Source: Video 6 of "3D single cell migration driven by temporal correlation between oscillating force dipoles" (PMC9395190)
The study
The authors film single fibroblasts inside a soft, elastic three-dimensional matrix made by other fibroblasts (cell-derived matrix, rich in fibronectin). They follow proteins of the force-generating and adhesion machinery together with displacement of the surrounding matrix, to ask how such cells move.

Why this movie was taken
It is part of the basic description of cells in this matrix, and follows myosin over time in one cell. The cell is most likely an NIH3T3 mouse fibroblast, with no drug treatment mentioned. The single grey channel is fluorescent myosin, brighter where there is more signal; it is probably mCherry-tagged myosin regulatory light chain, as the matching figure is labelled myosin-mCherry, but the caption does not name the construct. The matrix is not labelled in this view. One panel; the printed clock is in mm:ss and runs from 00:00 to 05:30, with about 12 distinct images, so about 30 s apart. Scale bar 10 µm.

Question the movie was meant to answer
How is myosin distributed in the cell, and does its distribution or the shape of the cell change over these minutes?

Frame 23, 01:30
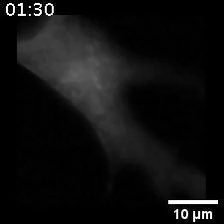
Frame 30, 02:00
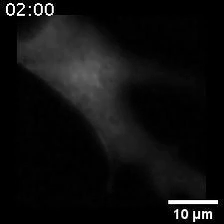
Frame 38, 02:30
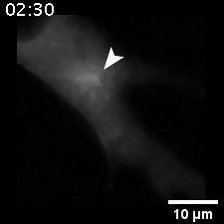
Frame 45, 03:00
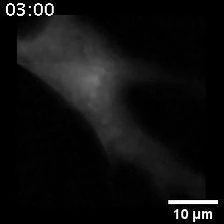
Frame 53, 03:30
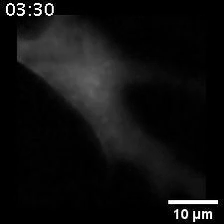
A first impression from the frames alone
A single myosin condensation builds, peaks and dissolves in place within about three minutes. Frames: a broad patch at 01:30 gains foci at 02:00, becomes a dense bar at 02:30 and a compact spot at 03:00, then fades from 03:30 and is almost gone by 04:30. The notes put its peak at about 1.4, 1.9 and then 1.5 times its surroundings, while whole-cell signal changes by only several per cent. Knowledge: non-muscle myosin II filaments assemble on actin and can concentrate when the network contracts; slow exchange is known mainly from stable stress fibres. Inference: a transient internal contractile node, acting without stress fibres, could be a unit of force generation in soft 3D matrix. The authors' arrowhead marks the same region, so the event itself is expected. The less expected parts are that it forms in the interior, not at the cortex, and does not visibly travel.

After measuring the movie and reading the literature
Myosin patch briefly brightens, then fades
In one fibroblast inside a soft matrix, the motor protein myosin gathers once into a patch a few micrometres wide for about three minutes and then disperses, the same event the authors already marked, plotted and linked to a local contraction.

What cannot be tested comes first. This is one event in one cell, with one plane, no volume marker, no actin label and no inhibitor. So the cause and depth of the patch are not shown, and no other movie here labels myosin.

What is seen is solid. The movie holds twelve distinct images. After correcting for whole-cell brightness, a spot in the body near the side-arm junction rises from baseline at 60 s to +37 grey levels at 150 s and is back by 300 s, while six other positions never exceed +12. A second normalisation gives the same time course. Peak contrast is about 1.4, less than the 1.9 first noted, and the rise is clear only within about 3 µm. Edge sharpness does not jump and the node is not saturated. 

Several measurements limit the reading. Raw cell brightness fluctuates by several per cent, and raw signal within 6.4 µm is as high at 270 s as at the peak. Optical flow and registration show no convergence specific to the event. A mild dip at 5-12 µm is within noise, so I cannot say whether the myosin came from nearby or from the whole cell. The patch drifts about 1.5 to 3 µm towards the fork, so 'in place' is approximate. 'Interior, not cortex' cannot be read from this view: cells here are about 8 µm thick, and a patch on the upper or lower cortex would project onto the middle.

The best explanation, near 75 per cent for this one event, is a myosin II pulse coupled to a short contraction. A structure crossing focus, or thickening without enrichment, remains possible.

The source paper reports the event: 'transient densification of the myosin signal', citing this movie. Figure 1c appears to show the same bar and spot, with profiles that rise and fall and a displacement map marked 'Contraction'. Its arrows are only partly convergent in that frame and nearly uniform afterwards, so the contraction evidence for this cell is modest. Figures 2 and 5 and two supplements add matrix cycles, adhesion images and laser-induced recruitment, not spontaneous myosin. In video 13 a laser-induced actin patch rises from about 125 to 249 and falls to 153.

The nearest other paper I opened shows myosin IIA pulses at the ventral cortex of osteosarcoma cells, slightly commoner under the nucleus and mostly leaving no fibre; a Rho and GEF-H1 network drives similar pulses. Nothing here is established as new: the finding is real and already the authors' own.

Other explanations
1) Stable myosin-rich structure or thick region passing through focus: about 12 per cent. For: one plane, no volume marker. Against: outline and edge sharpness steady; foci-to-bar-to-spot change confined to about 3 µm. The decisive test, a z-stack, does not exist.
2) Local thickening by contraction carrying diffuse probe, without enrichment: about 12 per cent, may coexist with a pulse. For: no volume marker; thresholded area falls from 431 to 392 µm2 between 180 and 330 s. Against: sharp core; body edges at the node unchanged.
3) Illumination, compression or annotation artefact: about 1 per cent. Against: six null positions stay below +12, and the event spans at least five distinct images.

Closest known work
PMC9395190 (source, opened): the same event. 
Nearest other paper, PMC7877910 (opened): NMIIA pulses at the ventral cortex of U2OS cells, slightly more frequent under the nucleus; most are transient and 'non-productive', the actin bundles collapsing as the pulse ends; blebbistatin does not stop the pulses. Same: central, transient myosin pulse without a lasting fibre. Different: 2D, TIRF, actin and adhesions labelled. 
PMC7710677 (opened): Rho/GEF-H1/myosin network giving contraction pulses in central areas of U2OS cells; 2D, often stimulated by GEF-H1. 
PMC13646499 (opened): ROCK1 recruitment to such cortical pulses. 
PMC7374753 (opened): actin waves and lateral protrusions on fibres; no matching myosin pulse in the passages read. 
PMC9000090 (not opened; abstract): model of pulsatile cortex. Baird 2017, Graessl 2017 and Jiang 2015 seen only as citations. 
Left as new: nothing established; only an unproven drift of about 1.5-3 µm.

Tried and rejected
Depletion ring: at 150 s the 6.4-8 µm ring is 0.92 of baseline (SD 0.06) and 8-12 µm is 0.96 (SD 0.038); drawing all excess from a nearby ring predicts 0.89-0.91, from the whole cell 0.96, so local and distant sources cannot be told apart. 
Optical-flow divergence at the node alternates in sign with global brightness: not specific; registration shows no convergence. 
Spur retraction timed to the pulse: spur rows y=180-190 about 8-11 up to 120 s, about 4 at 180 s, 2 by 240 s, but dimming near the spur base begins earlier and shrinkage continues to 330 s: not specific. 
Far side arm dims from about 9 to 5 from 90 to 150 s and stays low: no clear link. 
Focus change: no edge-sharpness spike. 
Videos 1 and 8 were viewed only, not measured.

